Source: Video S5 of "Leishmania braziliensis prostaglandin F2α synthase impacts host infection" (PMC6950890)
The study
The authors examine prostaglandin F2α synthase (PGF2S), an enzyme of the parasite Leishmania braziliensis: its expression, its location and its possible part in infection of mouse bone marrow-derived macrophages.

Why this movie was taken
To follow the enzyme during infection in culture. Parasites (strain Lb2903) express PGF2S fused to mCherry from the ribosomal locus. Macrophages were exposed to late-stationary-phase promastigotes (the flagellated form) for 2 h, washed, and kept at 33 °C and 5% CO2 in an incubator microscope for up to 48 h. This movie covers macrophages with a high number of parasites. Single panel, fluorescence only; mCherry-PGF2S is shown in cyan pseudocolour. Macrophages carry no label of their own; a matching merge with bright field is a separate file. No clock is printed and the frame interval is not clearly stated (the methods mention "18 min videos"). A scale bar is drawn without a value; the related figure uses 10 µm.

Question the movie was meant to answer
Where is the mCherry-PGF2S signal in infected macrophages, and does its distribution or brightness change over time?

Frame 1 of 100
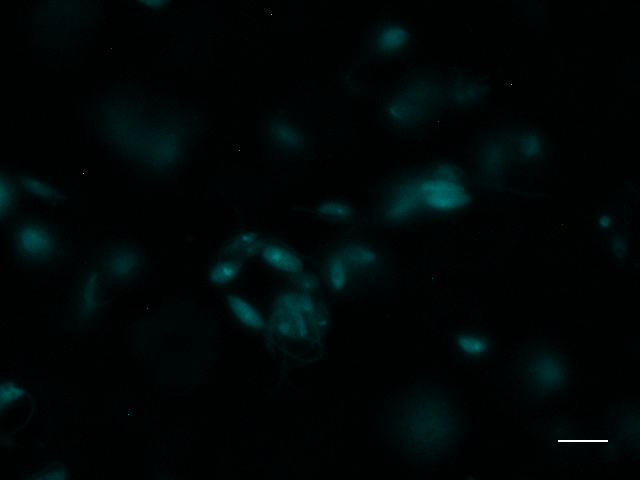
Leishmania braziliensis parasites have entered macrophages and are packed together inside some of them. Macrophages normally engulf promastigotes into vacuoles that fuse with lysosomes; over the next day or more, surviving parasites round up, shorten their flagellum and become amastigotes. PGF2S is known to reduce prostaglandin H2 to PGF2α, a lipid signal that could act on parasite or host. The movie asks whether the enzyme stays inside the parasite, reaches the host cell, or changes in amount. Because the ribosomal locus drives strong expression of the fusion, brightness reports fusion-protein level rather than native gene regulation.

At this point mCherry-PGF2S fills the parasite bodies, suggesting a largely cytosolic enzyme, with a brighter spot in several cells. Lipid bodies are one candidate, since prostaglandin synthases are reported there in Leishmania (PMC9991015), but parasites carrying mCherry alone show bright spots too, so a spot need not mark the enzyme's own site. Many bodies are still spindle-shaped, about 7 µm long if the bar is 10 µm, and thin, faintly labelled flagella trail from some or curl around a cluster, so these parasites have not finished becoming amastigotes. Several parasites ring a dark space, which the matching bright-field view shows to be the nucleus of one heavily infected macrophage. No clear signal fills the host cytoplasm; the diffuse patches elsewhere are mostly rounded, raised macrophages whose parasites lie out of focus. Isolated parasites also lie over macrophages, so they are probably single passengers rather than free swimmers.

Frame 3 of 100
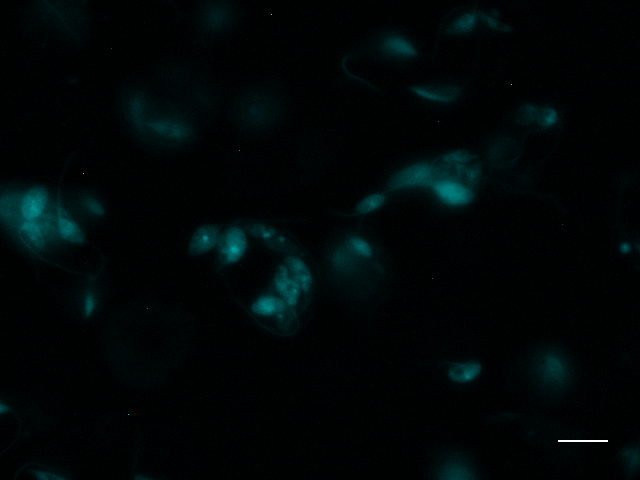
The macrophages are probably moving and reshaping, carrying their parasites with them. Around the dark space, two parasites that lined one side have shifted outward, while the spindle-shaped one opposite has moved in against the packed mass. These rearrangements span only several micrometres if the bar is 10 µm. If frames are many minutes apart, that fits cargo shifted by the host better than free-swimming promastigotes, which would cover far more ground. A flagellum now curves along what looks like the inner edge of the host cell, supporting the idea that the group is enclosed. At the field's edge, another parasite-rich group has come into view, with long flagella still attached.

mCherry-PGF2S stays in the parasites. The packed mass now resolves into bright lobes separated by dark gaps, either several crowded parasites or vacuolated ones, possibly under stress. An isolated parasite also shows a dark, signal-excluding compartment. Some bodies look plumper, but orientation could explain that. The brighter look of the cluster partly reflects sharper focus, so it does not show increased enzyme.

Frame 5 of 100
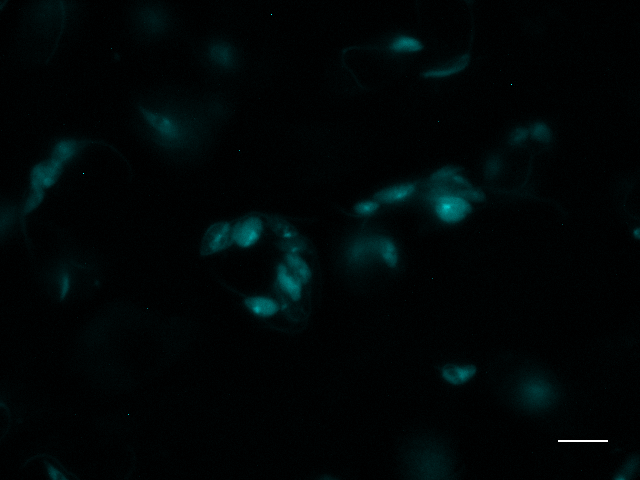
The parasites are being rearranged while still flagellated, most clearly in the group at the field's edge. There a loose cluster first separates, then three bodies line up end to end with flagella trailing from both ends. A host macrophage elongating or crawling could draw its vacuoles into such a file, but parasite motility could contribute, and without a host label I can't confirm that all three are inside. Around the dark space the ring of parasites persists, and the two that had shifted outward have moved back in, so this looks like jostling rather than directed transport.

The packed mass now resolves into a few distinct elongated bodies, which favours crowded parasites over the vacuolated, stressed ones suggested earlier. mCherry-PGF2S remains inside parasites, with bright spots and signal-poor compartments, possibly nuclei or vacuoles; the isolated parasite has kept its dark compartment. The blur around the edge group faded as bodies changed focal plane, so it does not indicate enzyme released into, or lost from, a host cell.

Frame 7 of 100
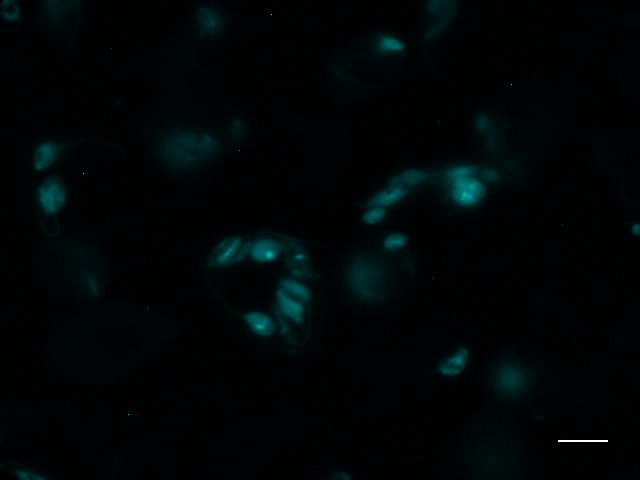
The ring of parasites is being carried as one unit, which strengthens the case that a single macrophage holds them. The whole ring shifts about 4 µm (if the bar is 10 µm) while its members keep their order around the dark space, and the nearby isolated parasite moves about 3 µm the opposite way, so stage drift can't explain it. A flagellum still arcs along the dark space, and two crowded bodies now lie side by side.

The edge group's file was short-lived: two members swung aside and then returned, leaving two plump bodies, one with a looped flagellum. That looks like repeated jostling, so my idea of a host drawing them into a file is weakened.

The neighbouring group spreads into a curved row, perhaps along a bending host edge. Its largest, brightest parasite looks rounder and shows several bright mCherry-PGF2S spots where one stood out before; rotation, overlapping parasites or vesicles could each explain this. I see no enzyme spreading into host cytoplasm.

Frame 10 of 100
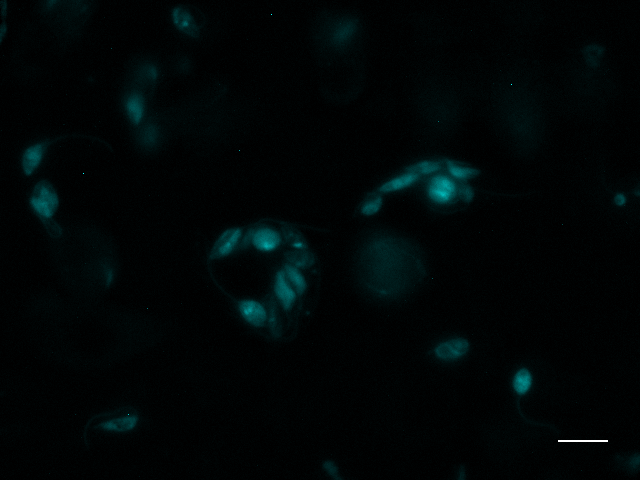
The macrophages seem to hold their parasites in lasting groups while reshaping around them. The ring wobbles by about 2 µm (if the bar is 10 µm) but keeps its order, as expected for one host. The neighbouring row closes into a nearly continuous arc of slender bodies beside the bright round parasite, probably pressed along a host edge. That parasite stays round, but its spots now form a short bar, which rotation or overlapping bodies could explain.

Other parasites are more mobile. Near the field's edge, a flagellated spindle-shaped one advances slowly, then shifts some 15 µm between the last two frames. The matching bright-field view places it over an elongated macrophage, so its host is probably carrying it.

One diffuse patch splits into separate parasites, supporting the out-of-focus reading. Another, between the ring and row, widens and dims, with a thin flagellum-like line along its rim. Bright field shows a rounded, raised macrophage there, so its parasites probably sit out of focus, though mCherry-PGF2S in host cytoplasm cannot be excluded in that cell.

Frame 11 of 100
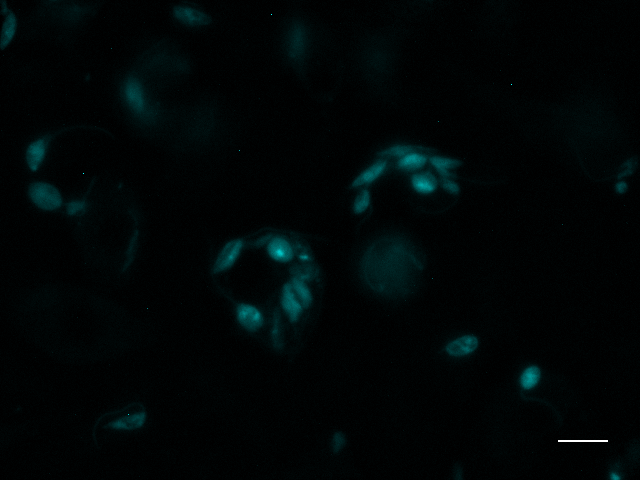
The macrophage that probably holds the curved row is still reshaping. Its parasites move together by about 4 µm (if the bar is 10 µm) and the row bends more tightly around a dark space, resembling the ring's layout. Isolated parasites shift about 2 µm the opposite way, mostly more than the roughly 0.5 µm drift of the whole scene, so they too are probably moved by their own hosts. A flagellum now trails from the row's end, so at least this member has kept a long one.

The bright parasite now separates from a plump neighbour, and its bar of mCherry-PGF2S gives way to one off-centre patch. This favours rotation or overlap over lasting rebuilding of a compartment.

The diffuse disc, about 13 µm wide, now has thin curved lines on opposite sides. They are probably flagella or slender parasites pressed against a rounded macrophage's edge, which makes one defocused parasite less likely. Its even glow could come from parasites out of focus or from mCherry-PGF2S in host cytoplasm. The ring keeps its order, with no visible release of enzyme.

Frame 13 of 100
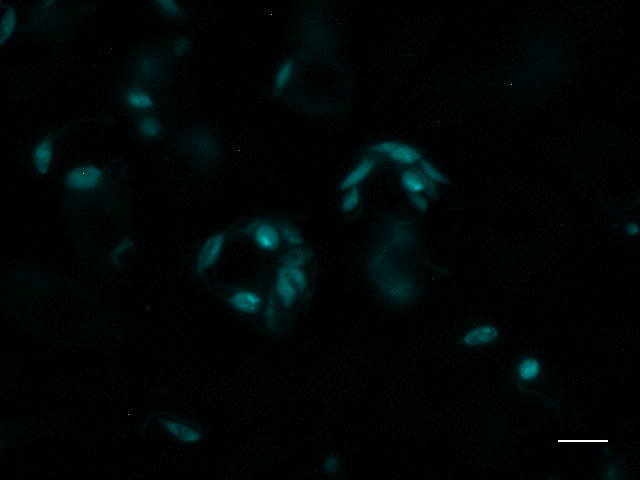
The macrophages keep hold of their parasite groups while individual parasites turn and shift within them. The ring moves about 3 to 4 µm (if the bar is 10 µm) with its order intact, and the neighbouring row tightens into an arch of slender bodies around its dark space. Nearby isolated parasites do not share this motion, so drift alone can't explain it. One ring member goes from plump to elongated, probably by tilting, a caution against reading single round profiles as amastigotes.

The diffuse disc now breaks into uneven patches, with a curved line inside and a flagellum-like strand projecting outward. That favours defocused, moving parasites over mCherry-PGF2S evenly filling host cytoplasm, though weak autofluorescence could add to the glow. Another hazy patch, farther off, resolves into separate bodies. A sharpened spindle-shaped parasite lies against a faint rounded outline, probably its host's edge.

A flagellated parasite away from the groups turns and moves roughly 10 µm, mostly in the last step, by swimming or being carried. Clear mCherry-PGF2S signal remains confined to parasites.

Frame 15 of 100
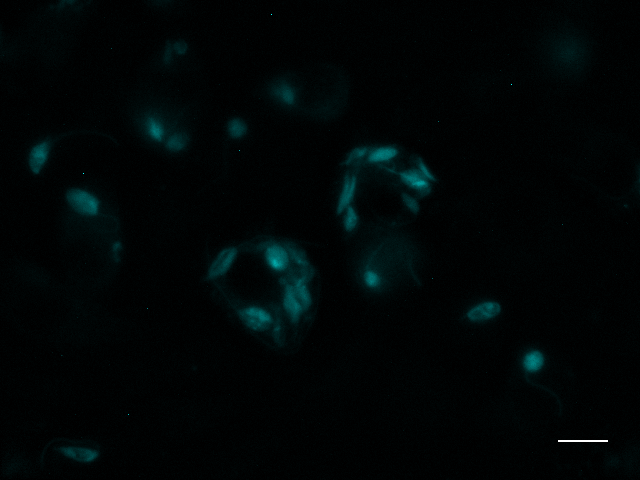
The macrophages still carry their parasites in cohesive groups. The ring shifts about 4 µm (if the bar is 10 µm) with its order intact, while the isolated parasite nearby moves about 5 µm the opposite way. The neighbouring arch closes further around its dark space: its far flank steepens, and a slender member that had splayed outward folds back in, as expected if parasites are pressed along a host edge that is rounding up.

In the diffuse disc, a compact bright parasite comes into focus as the surrounding haze fades. This strengthens the defocused-parasite reading, though a weak glow remains. Another hazy patch resolves into a round parasite with a long flagellum, so rounded profiles here need not be amastigotes.

One flagellated parasite travels about 20 µm flagellum-first. Leishmania swims that way, but its flagellum stays hooked throughout, so a crawling host may be carrying it. Clear mCherry-PGF2S signal remains within parasites.

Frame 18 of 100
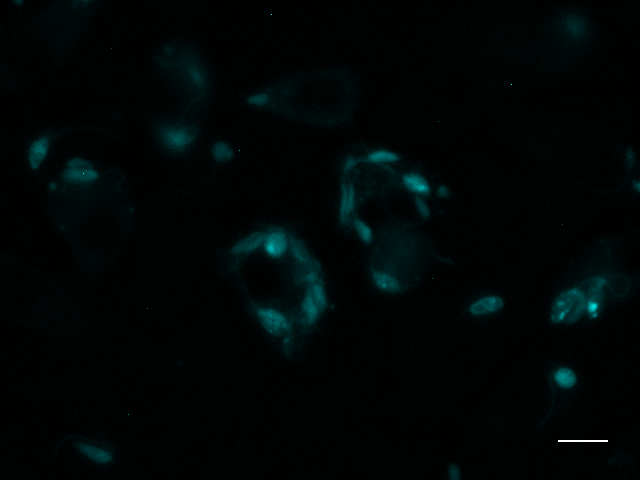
The macrophages are reshaping and carrying parasites, and their own faint outlines are now showing. One host draws into a teardrop about 20 µm long (if the bar is 10 µm), with its parasite at the narrowing tip. Another outlines itself beneath a body that moves about 6 µm and resolves into two side by side, probably by rotation, since a single step is thin evidence for division.

In the diffuse disc, the parasite sharpens at the rim while the glow stays even and round, as expected for a rounded host with a parasite against its edge. In the arch host, a faint grain begins to show between the parasites and the dark space. Autofluorescence is a poor explanation for either signal, because macrophages without visible parasites in the same field stay near background. Scattered light from parasites out of focus, or mCherry-PGF2S outside recognisable parasites, is likelier.

A new flagellated group enters and advances about 9 µm as a unit inside a spread macrophage. Its parasites carry intense mCherry-PGF2S spots, possibly vesicles or lysosomes, where mCherry is known to keep its fluorescence (PMC3931630). They arrived this way, so I did not see the spots form.

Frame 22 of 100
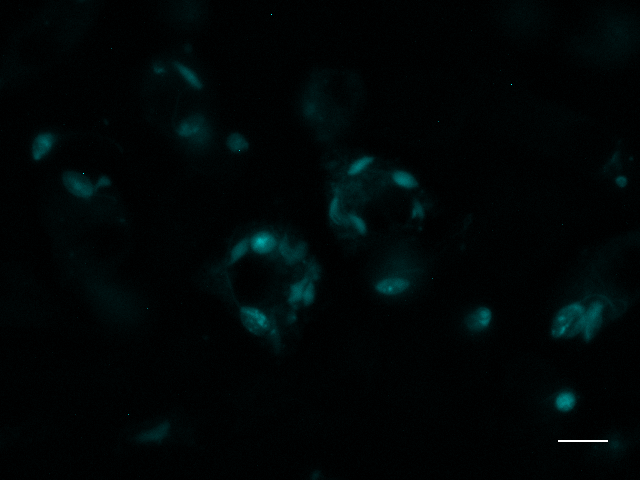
The macrophages keep changing shape around their parasites. The teardrop host draws in its tip and rounds up, and its parasite moves inward and blurs; another host stretches away from its parasite. The two bodies I noted there now look like one plump body with a smaller one attached, which further weakens a division reading.

In the newer group near the field's edge, the most intense mCherry-PGF2S spot disappears within one step, leaving an evenly labelled spindle about 8 µm long (if the bar is 10 µm). Reorientation or refocusing explains this more easily than clearing a vesicle, so I am less confident in the lysosome idea for that spot; its neighbour keeps its internal spots.

In the two crowded hosts, some flank parasites look ragged, with small granules nearby. Early parasite breakdown is possible, but overlap and defocus remain likely. In the arch host, mesh-like mCherry signal becomes clearer around the smooth dark nucleus while the area of bright parasites shrinks. Parasite material in host vesicles, or enzyme in host cytoplasm, fits this better than autofluorescence, since macrophages without visible parasites stay dark.

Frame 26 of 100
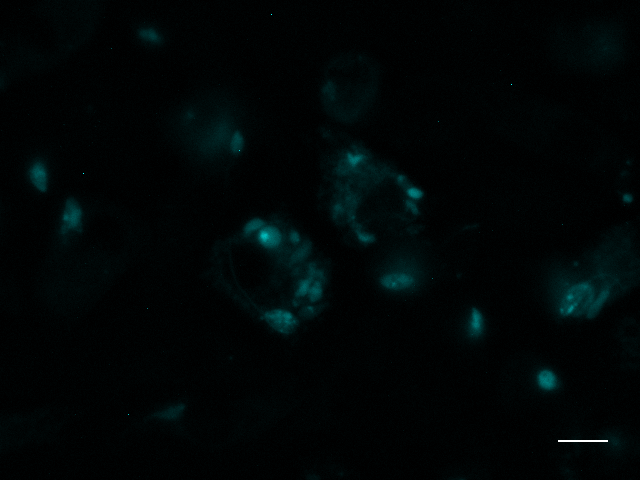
The arch macrophage may now be breaking down some of its parasites. Its members stay smooth spindles at first, then the one on the left flank thins, and by the last step most have become short, irregular pieces about 2 to 4 µm across (if the bar is 10 µm). Granular, mesh-like mCherry signal beside the dark nucleus becomes more distinct. Neighbouring parasites stay intact and in focus, so refocusing of the whole field can't explain this, though local tilt could. If it is digestion, mCherry, which stays fluorescent in lysosomes (PMC3931630), could linger in phagolysosomes, so granules outside recognisable parasites need not be secreted enzyme.

The ring host is less altered: its bright round parasite keeps a compact off-centre spot, favouring a lasting internal structure, while flank bodies look smaller and rounder, through amastigote conversion, damage or overlap. A flagellum still arcs along its nucleus.

Elsewhere, the stretched macrophage retracts, and another host's parasites blur into a haze as it rounds up out of focus.

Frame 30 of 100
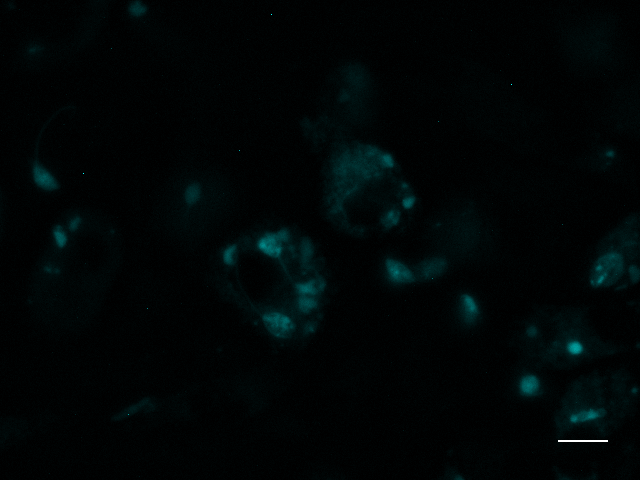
The arch macrophage keeps its altered contents, which strengthens the case that some parasites are being broken down. Its smooth spindles do not return; one flank carries compact pieces about 2 to 3 µm wide (if the bar is 10 µm), while grainy mCherry signal fills the opposite side more evenly. That signal could be mCherry lingering in phagolysosomes, but enzyme in host cytoplasm remains possible.

In the elongated host at the opposite side, one parasite body resolves within a step into smaller bodies and granules. Fragmentation or separation of overlapping parasites fits better than division.

Other parasites persist: one shows a flagellum some 15 µm long, and flagella still arc along the ring host's nucleus. That host's bright round parasite loses its compact spot, weakening my reading of a lasting structure, whereas the edge group's spotted parasite keeps its spots. The rounded macrophage between the two crowded hosts settles, and a second parasite shows beside its first.

Two infected macrophages crawl in with faint, grainy cytoplasm as well as parasites, one of them about 3 µm across, round and amastigote-like in size. Macrophages without visible parasites remain near background, so this grain also looks linked to infection rather than autofluorescence.

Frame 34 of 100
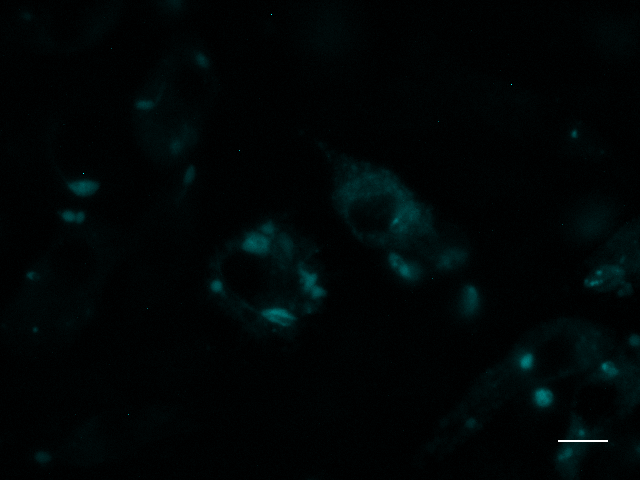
The arch macrophage has polarised and is stretching, and its mCherry signal now follows the cell's shape. It draws out a narrow tail at one end while grainy signal fills the body around its dark nucleus, about 8 µm wide (if the bar is 10 µm). The compact pieces on its flank dwindle to a small bright remnant. This fits continued parasite breakdown with mCherry lingering in host vesicles, but tilt or enzyme in cytoplasm remain possible.

The ring host keeps its parasites: one flank body rounds up to about 3 µm. Its plump, many-spotted parasite becomes a slender striped spindle, so its plumpness was probably orientation, while the bright round parasite across the nucleus becomes lobed rather than spindle-shaped. Fine flagella still run along and across the nucleus.

One newly arrived macrophage extends a process at least 20 µm long, and a faint small body shifts along it, probably as vesicle cargo. Its round parasite stays beside the dark space. A neighbouring rod-like parasite becomes compact, by folding or turning. The edge group's spotted parasite keeps its spots.

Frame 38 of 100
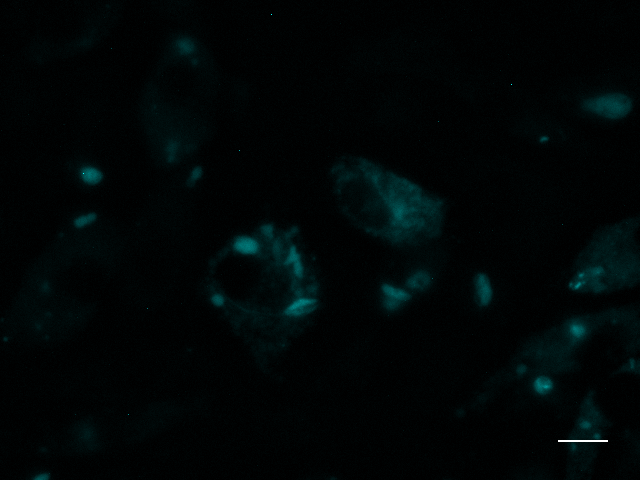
The arch macrophage has retracted its tail and become a blunt wedge, and its grainy mCherry signal moved with it, gathering on one side of the sharply bounded dark nucleus. Its last bright remnant is no longer visible, leaving granular signal that fits lingering phagolysosomal mCherry; cytoplasmic enzyme remains possible. Two bodies behind it swing inward and then out. They belong to a separate macrophage pressed against this one, the cell that was rounded between the two crowded hosts, so its own reshaping probably moves them.

The ring host extends a faint, grainy protrusion while its striped spindle tilts, still beside a flagellum. Its ragged flank now shows a slender body, favouring overlapping parasites over breakdown there.

Below the crawling macrophage, a small rounded macrophage holds a parasite that stays round through every step, about 4 µm wide (if the bar is 10 µm) with signal-poor compartments, the best amastigote candidate so far. A smaller doublet elsewhere alternates between paired spots and a single rod, arguing against division. A flagellated spindle becomes compact, by turning or rounding up.

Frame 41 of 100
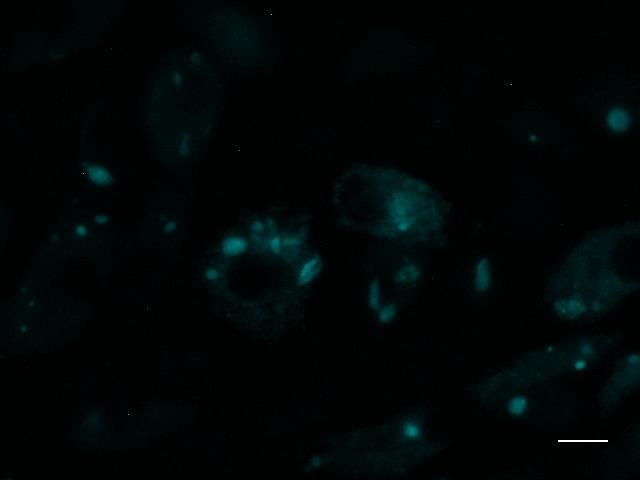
One macrophage crawls rapidly, carrying a bright parasite about 40 µm (if the bar is 10 µm), mostly in two steps. It first stretches with a thin strand behind, then a second host body appears apart from it. Overlapping hosts separating is likelier than cytokinesis, since no mitotic rounding appears. The round amastigote candidate shifts only about 6 µm, as expected if it sits in a different macrophage.

A rod-like body near a stretched host becomes two small bodies that drift apart and stay separate. That revives division as a possibility, though overlapping parasites fit too.

The edge group's long-lived mCherry-PGF2S spots fade into even grain, through defocus or redistribution, and grain now also fills their macrophage around its nucleus, so a third well-infected host is coming to resemble the arch host. In the arch macrophage, a small spot reappears beside the nucleus amid grainy signal, so its last remnant had probably only gone out of focus. The compacted parasite is again a flagellated spindle, so it had turned, not converted. The ring host retracts its protrusion while its striped spindle pivots, probably pushed by the host.

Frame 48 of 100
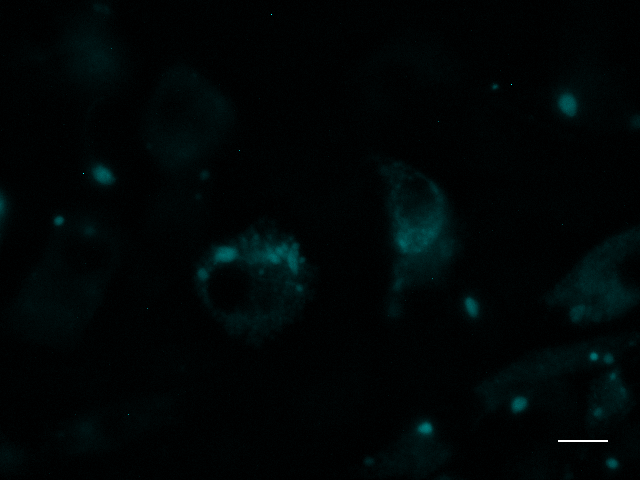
The two heavily infected macrophages are contracting and reorganising their contents. The ring host rounds up, and its striped parasite slides about 4 to 5 µm (if the bar is 10 µm) along the flank into the crowd while the dark nucleus becomes rounder. The crowd now looks finely lobed and granular, which fits tighter packing or early breakdown, but slender bodies remain recognisable. The arch macrophage narrows and swings around, drawing out a pointed tip. Its grainy mCherry signal encloses the nucleus, so material in host vesicles is probably being redistributed rather than increasing.

The bodies behind it come to line the rim of a faint rounded outline, the neighbouring macrophage pressed against it, then blur into haze, through defocus or degradation.

In another host, three small bodies fade over several steps while the cytoplasm keeps its weak, even glow. Loss of focus or digestion would explain this; release of enzyme gains no support. Elsewhere a parasite keeps its long flagellum, so conversion remains uneven.

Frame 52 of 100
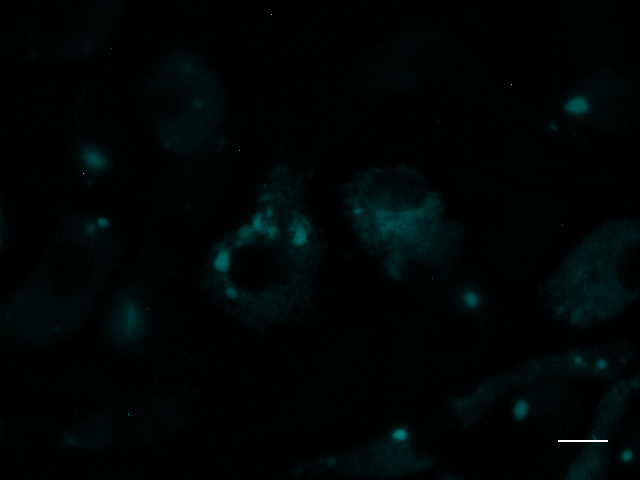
The ring macrophage is redistributing its parasites around its dark nucleus. As the nucleus moves about 7 µm (if the bar is 10 µm) toward the cell's middle, the crowd spreads along its rim and separates into compact bodies, mostly 2 to 4 µm across. This makes tight packing a better explanation than early breakdown for the lobed look I described before, though small granules remain. They fit rounding parasites, but tilt could shorten spindles. A grainy protrusion re-forms, and some granules lie within it.

The arch macrophage swings, draws in its pointed tip and broadens, while its grainy mCherry signal gathers on one side of its nucleus. The hazy lobe moves with it, but bright field shows that lobe to be the neighbouring macrophage, held tightly against it.

In another host, two small bodies come together, from about 6 to 2 µm apart, so close pairs need not mean division. A blurred, elongated parasite appears in the last step, probably from another focal plane. Enzyme release into cytoplasm remains unproven.

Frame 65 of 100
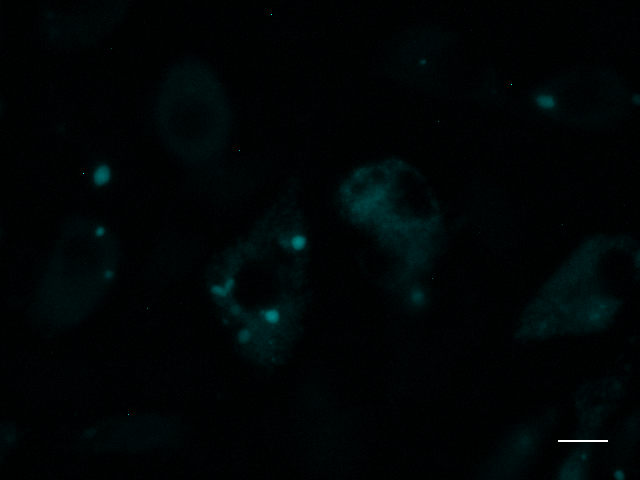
The ring macrophage is dispersing its parasites around the dark nucleus as it elongates. The crowd thins, and one bright body travels along the rim to the opposite end of the cell over several steps, probably carried in a vacuole by cytoplasmic flow or motors. Most bodies are now compact, about 2 to 3 µm across (if the bar is 10 µm), and no flagella are visible. This supports amastigote conversion, although a V-shaped pair of rods remains and the dimmer bodies could be out of focus or degrading.

In the arch macrophage, grainy mCherry signal gathers beside its nucleus and surrounds small round signal-free holes, probably vacuoles. The attached neighbour shows its own dark nucleus, then stretches. A spot comes to its tip, but this is probably the single parasite of a vacuole-filled macrophage that blurs, is carried against the neighbour and sharpens again, so nothing points to capture.

The right-edge host that held the spotted parasite has lost its distinct bodies and keeps even grain around its nucleus. In another host, two small bodies repeatedly meet and separate, again arguing against division. Apart from the grain in crowded hosts, host cytoplasm shows no clear brightening that would indicate enzyme release.

